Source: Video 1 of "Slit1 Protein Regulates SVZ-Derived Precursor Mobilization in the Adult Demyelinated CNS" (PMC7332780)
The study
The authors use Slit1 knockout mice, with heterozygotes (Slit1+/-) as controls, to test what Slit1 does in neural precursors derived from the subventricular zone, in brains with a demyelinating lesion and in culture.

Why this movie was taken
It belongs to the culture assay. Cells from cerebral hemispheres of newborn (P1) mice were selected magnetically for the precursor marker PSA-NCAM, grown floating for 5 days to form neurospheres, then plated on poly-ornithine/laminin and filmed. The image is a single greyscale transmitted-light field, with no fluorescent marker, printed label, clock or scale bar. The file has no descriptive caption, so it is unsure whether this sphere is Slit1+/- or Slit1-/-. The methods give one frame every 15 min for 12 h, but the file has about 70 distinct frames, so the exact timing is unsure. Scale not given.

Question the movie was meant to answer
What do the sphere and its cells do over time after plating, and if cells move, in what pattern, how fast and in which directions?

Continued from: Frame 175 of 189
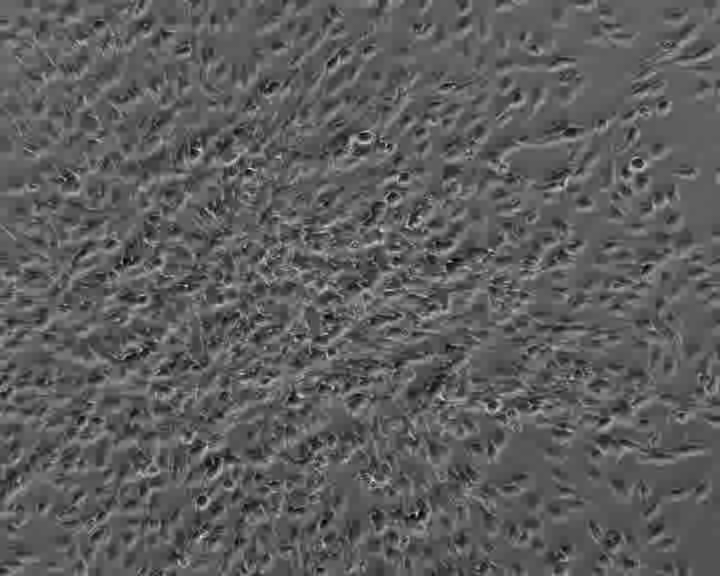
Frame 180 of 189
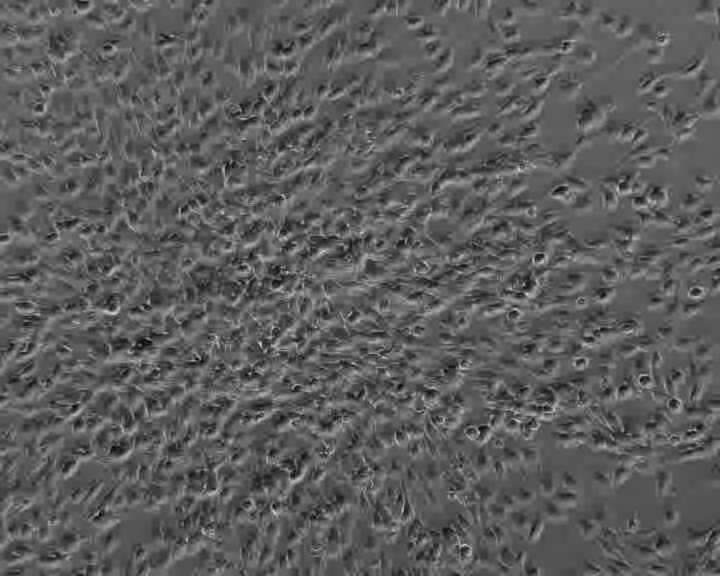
Precursors keep redistributing within the sheet, and the small spaces below the former core are reoccupied by elongated cells at the first image update, which probably skips an image and so spans about twice the usual interval. Local gaps are reversible, as expected if cells move into whatever ground their neighbours vacate. A fan of spindle cells still points outward along the lower side, and no thick clump re-forms at the centre.

On the open side, the file bordering the lower gap gives way to irregular groups, then to a cluster of round cells with a separate string beyond it, so its steadier guidance was also temporary. A long file higher up shortens and loosens. The gap stays largely bare, although the outermost strip becomes slightly fuller, and the leaders beyond the field cannot be judged.

By the end, more round, bright-rimmed cells dot the fringe. They could be pausing, losing grip or entering division; the sharper image here could also make them more conspicuous. No division can be confirmed from two updates.

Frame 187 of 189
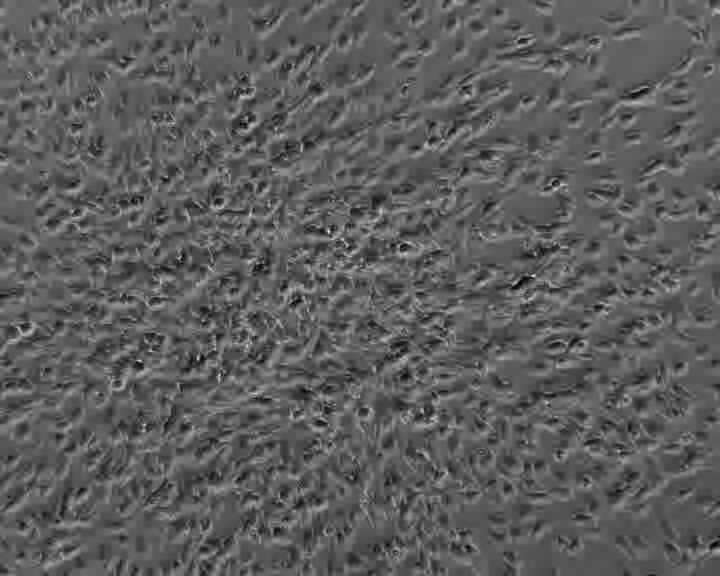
The precursors approach an even, loose sheet. On the open side, the lower gap that had stayed largely bare fills by the last image update with separate cells pointing in mixed directions, so the sheet still supplies cells to vacant ground. Filling is uneven: an oval bare patch remains high in the fringe and a smaller one at mid-height, each partly bordered by files or curved strings of cells.

Fewer round cells stand out in the fringe, and the round-cell cluster near the lower gap breaks up without a clear set of daughter pairs. Some may have been paused or weakly attached cells that re-spread, but the image is softer at the end and would hide bright rims, so their fate cannot be read across three updates.

In the former core, a small dark group appears and disperses, so cohesion is now brief. Spindle cells still fan outward from there along the lower side, preserving some of the sphere's original outward order after the sphere itself has gone. On the open side the oblique lighting itself favours that direction, so outward order there is less certain. The cause of the order, crowding or a secreted cue, remains unresolved.

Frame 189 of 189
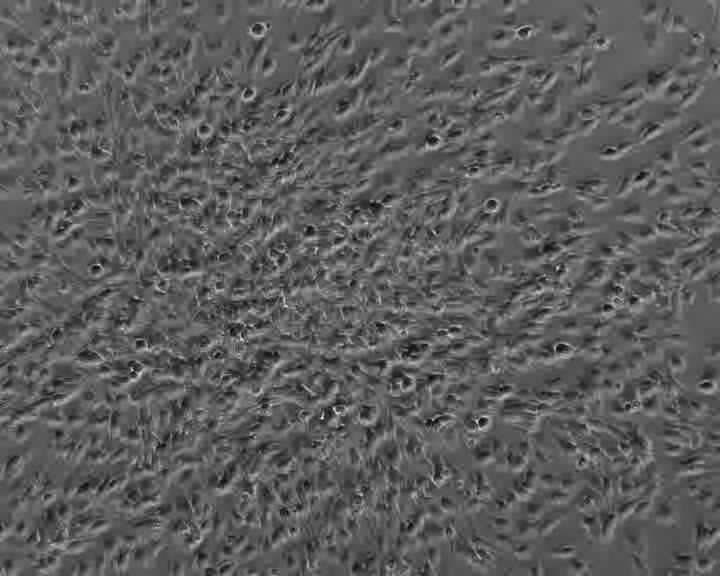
The precursors end the movie as a loose, nearly continuous sheet that still rearranges locally, with little change in overall cover. In the single image update here, separate cells and short outward-pointing bundles take over the mid-height bare patch. The upper one remains partly open, and cell-poor ground appears lower on the open side and at its outer edge. Cells therefore keep trading space as neighbours arrive and leave.

No thick clump re-forms in the former core, but spindle cells there still fan outward, most reliably along the lower side, so radial order outlives the cohesive sphere.

Round, bright-rimmed cells again dot the sheet, without clear daughter pairs. This sharper image probably reveals them better; some could be pausing or entering division.

Overall, the sphere dispersed radially, fastest at first and then at a steadier pace until its leaders left the field, while the dense sheet behind them went on filling the view. Migration probably did most of this. With genotype unknown, this movie cannot assign that pattern to Slit1.

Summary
The neurosphere is a cohesive reserve of neural precursors, and laminin lets its rim cells grip, elongate and crawl outward. Real time is uncertain, so I use frame numbers. At frame 1 the core is compact and fringed by short processes. By frame 25, spindle-shaped emigrants form a halo nearly one sphere diameter wide. The front on the open side then gains roughly half a diameter every 25 frames, until its leaders reach the edge of the field around frames 98–102. Behind them, the dense sheet advances by about another diameter by frame 167. Small packed cells hold together at the centre until about frame 125, and clumps re-form briefly until about frame 160. By frame 189 the precursors form a loose, nearly continuous sheet.

Migration probably dominates: a ball of many cell layers could supply much of this sheet. Precursors also divide on the way: a round cell becomes two in place at frames 15–21, 71–82, 125–128 and probably 171–173. Postnatal neuroblasts are known to divide while migrating (PMC8583928). The division rate cannot be counted in the crowded sheet.

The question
The movie answers this partly. After plating, the sphere disperses into a sheet (frames 1, 102, 189). Cells leave on all sides and travel outward, mostly as separate spindle-shaped cells or short, temporary files; many outer cells point in mixed directions (frames 25–102). On the open side the front moves about 0.1 sphere diameter per new image up to frame 25, then about 0.06–0.08, a modest slowdown followed by a steady pace. After about frame 100 it is out of view, so any later slowing cannot be judged. Absolute speed cannot be given without scale or reliable timing; the file holds 70 distinct images, and probably skips one at frames 160 and 176. Another sphere from the paper (Video 2) also disperses on all sides and stays strongly radial to the end, but neither genotype is known here, so Slit1's role is not answered.

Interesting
1. Outward order outlives the sphere. It is clearest along the lower side; on the open side, the oblique lighting favours the same direction and exaggerates it. Crowding or contact inhibition could impose direction, or a secreted repellent could fade with distance. That order exists is fairly certain; its cause and its fall-off with distance are not. Plate two spheres close together, or wash medium steadily past one, with and without Robo blockade, and track sparsely labelled cells.

2. End-to-end files repeatedly form and dissolve, some crossing the outward direction (frames 102, 138). Precursors may follow neighbours, processes or deposited trails only briefly. I am confident that files turn over, less so that they guide cells. Remove polysialic acid with endoneuraminidase, label membranes sparsely, and measure file lifetime and cell paths.

3. Central cells repeatedly clump and loosen (frames 128, 153, 158), so dispersal may involve reversible adhesion instead of simple draining. Confidence is moderate, because crowded cells cannot be traced and focus changes contribute. Image a nuclear reporter in three dimensions with N-cadherin blockade, adding division and death markers to identify round and refractile bodies.

